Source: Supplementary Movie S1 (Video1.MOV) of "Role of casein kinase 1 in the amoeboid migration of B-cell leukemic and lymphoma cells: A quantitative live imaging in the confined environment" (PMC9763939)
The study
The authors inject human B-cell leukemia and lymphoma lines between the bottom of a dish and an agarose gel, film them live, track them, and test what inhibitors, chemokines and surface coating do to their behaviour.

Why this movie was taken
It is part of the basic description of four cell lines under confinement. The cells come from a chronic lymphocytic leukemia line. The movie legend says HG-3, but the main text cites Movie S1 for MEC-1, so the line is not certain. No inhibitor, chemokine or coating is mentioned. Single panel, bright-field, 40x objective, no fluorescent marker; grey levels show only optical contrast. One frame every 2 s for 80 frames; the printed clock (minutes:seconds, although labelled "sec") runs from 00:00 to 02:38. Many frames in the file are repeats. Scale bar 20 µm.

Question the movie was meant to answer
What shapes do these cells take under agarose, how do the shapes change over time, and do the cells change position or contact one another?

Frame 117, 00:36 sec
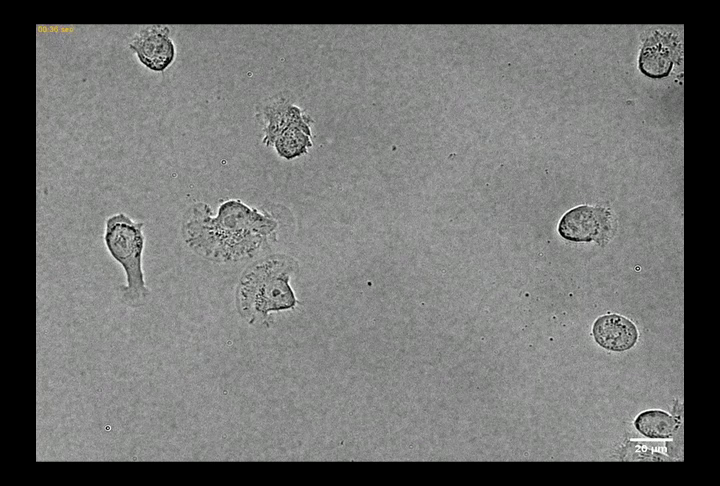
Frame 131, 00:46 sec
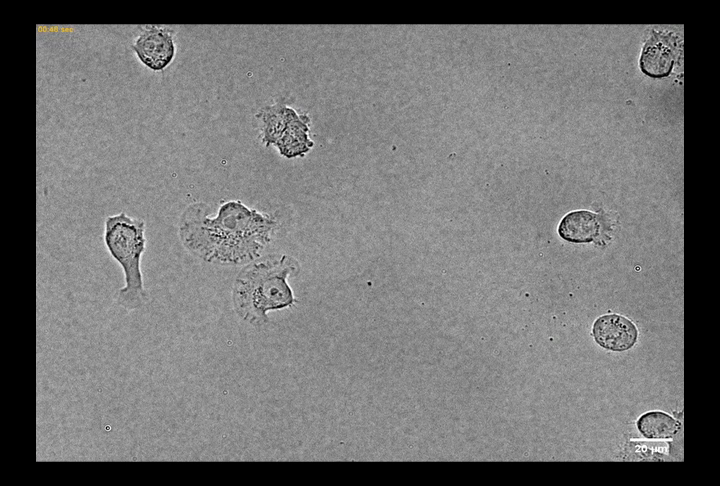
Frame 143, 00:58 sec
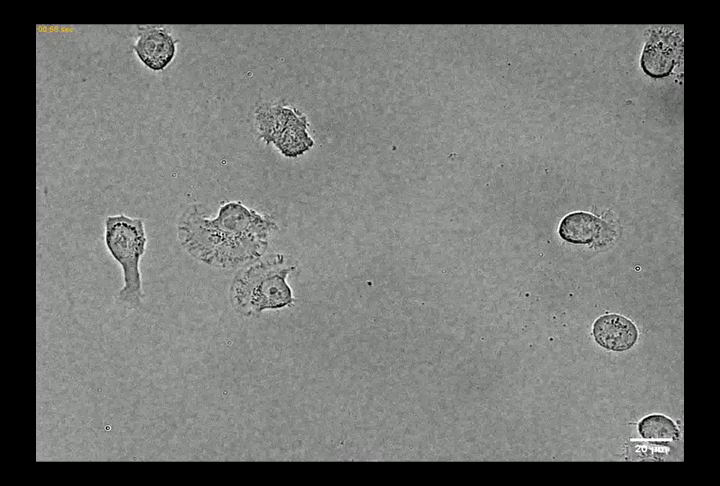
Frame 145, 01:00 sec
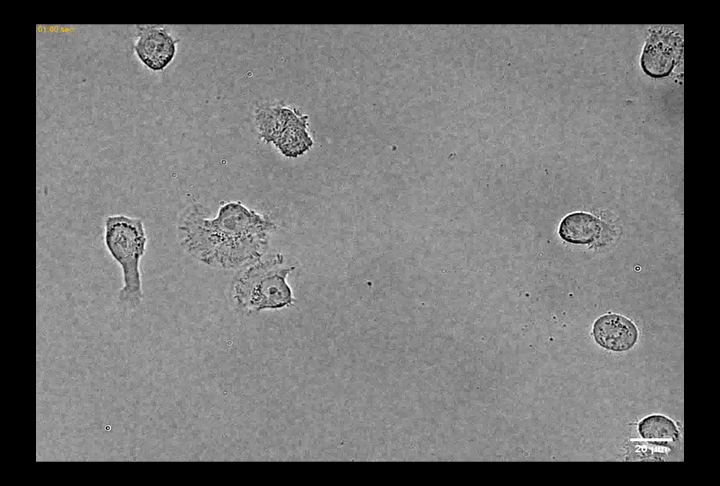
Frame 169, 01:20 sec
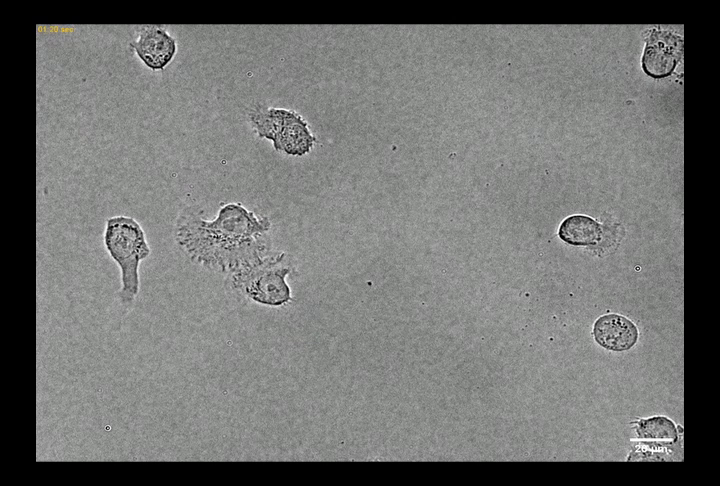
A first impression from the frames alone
The necked cell's future front seems to be pre-marked by dark flecks on its flank before the lobe emerges. Seen: by about 00:36-00:58 dark flecks and small irregularities lie along one flank of the body while the original fan is still present. A blunt bump emerges from this flank at about 01:12-01:20, becomes a ridged lobe, and takes over as the old neck retracts. Established: local actin or Rac activity can precede polarity change. Inference: the new front may grow from a pre-existing ruffling or vesicle-rich patch rather than from a random site or only after the old front collapses. The patch faces the approaching central cell, so a neighbour-derived cue is a further guess.

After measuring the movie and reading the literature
Dark flecks alone did not mark one cell's fronts
In one crawling leukemia cell, dark specks near the future front were there from the start and also lined sides that gave no lasting front, and only one of its two new protrusions grew from a clearly specked side, so the specks alone did not foretell where it would grow.

The deciding test, fleck position against new fronts in many cells, could not be run. What follows is one cell with two new protrusions, and no marker.

The reader saw real things: dark flecks on the flank of the necked cell, small irregularities, then a lobe there while the old neck withdraws. The claim that flecks pre-mark the front is not supported.

The film holds 80 distinct images at 2 s, with sub-pixel drift and an almost still nucleus. Flecks do not first appear at 36 s: they are in the first image, in three bands that stay nearly in place for about 100 s by eye. Four of six perimeter sectors carry interior flecks. The top had most, 0.51 per 10° against 0.34 at the future lobe, and two of the four flecked sectors gave no lasting front. Of the two new protrusions, one grew from a flecked arc; the other, at lower left from 74-100 s, grew where almost no interior fleck had been detected.

Several measurements pull the other way. The flecked top and upper left bulged slightly until about 58 s before retracting, while the fleck-poor left stood still, so early edge activity and flecks shared an arc. Fleck signal at the lobe site rose at 40-66 s, in a fixed ring as well at two of three thresholds, and some stronger interior spots rose. At one band it rose perhaps 20 s before the edge moved, at its neighbour it did not. 'Fleck-free' depends on ignoring spots within 2.5 px of the edge; the fixed ring, which includes the dark edge line, does not separate the sides at the highest threshold. A permissive role therefore stays open.

Edge activity does precede collapse of the old neck. One measure gives outward shifts at about 40, 52 and 68 s down the flank; a second agrees only for the lower flank. A travelling ruffle is suggested, not shown. A neighbour cue cannot be judged from one event.

The source paper offers an ordinary identity: vesicles gather in the MEC-1 rear, with bright-field granules in the Rab11-positive region. Figure 1B appears to show other cells of this movie under the label HG-3. The passages read do not describe the turn; several supplementary images were not opened.

Nearest known work describes protrusive activity travelling along amoeboid cell edges; lateral responsiveness and pseudopods near earlier ones are also known. Endosomes moved to the periphery can drive protrusion. Four other movies gave no scored repolarisation. Low rank.

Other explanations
Vesicle-rich patch prepares or permits the new front (about 20%). For: flecks precede the lobe; fleck signal rises at the site, perhaps about 20 s before the edge at y 250-258; early edge activity is confined to the flecked arc; vesicle position can drive protrusion in other cells (PMC12227070). Against: 2 of 4 flecked sectors gave no lasting front, and 1 of 2 protrusions came from a fleck-poor arc.

The added flecks at 40-66 s are small ruffles of the growing front (about 40% for that subset; compatible with the main account). For: most of the rise goes with edge displacement. Against: one band rises first, and some stronger spots increase too.

Neighbour cue (about 10%). For: the lobe faces the central cell and later meets it. Against: at 48 s the background gap was about 38 px (18 µm), subject to missing thin lamella, and the second protrusion is on the far side. One event cannot decide.

Optical artefact (about 5%). Bright-field shading can make dark dots, but the bands persist with negligible drift and nuclear movement.

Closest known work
Nearest: PMC3305346 (passages opened): protrusive activity and curvature waves travel along the boundary from front to back in Dictyostelium. Same: edge activity along a side. Differs: organism; here it would start at a cap opposite the old neck.

PMC9763939 (source, opened): granules/vesicles in the rear of MEC-1 under agarose. Same: granule-rich region away from the old front. Differs: line, no turning analysis.

PMC10553818 (passages opened): neutrophil-like cells turn to a stimulated lateral edge. Same: new front at a side. Differs: imposed signal, no granules.

PMC7465517 (passages opened): new pseudopods start near earlier ones. Same: place is not random. Differs: Ras/actin memory.

PMC12227070 (passages opened): moving Rab25 endosomes to the periphery drives actin protrusions; nearest support for the reader's guess. Differs: cancer cells, forced positioning.

PMC6705860, PMC7725310: search openings only.

Left as new: at most one description of one HG-3 cell.

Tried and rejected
Two first segmentations failed because the black movie border was filled in; their edge radii were discarded and the image cropped. The halo-crossing edge had one very noisy band (sd 4 px at y 250-256) and unstable upper bands, so I claim no clean travelling wave or speed. The Video 13 vesicle test gave 10 of 10 measurements at 120-180° (median 160°), from few cells, overlapping windows and already polarised cells; it does not test front prediction. Other cells were viewed by eye only: the bottom-right cell makes a left front from a side that already bears fine spikes and is partly under the scale bar; the right cell keeps ruffling on one side. Neither is a usable test. The fixed-annulus fleck count does not separate flecks from the dark edge line and so cannot by itself show a fleck-free side.

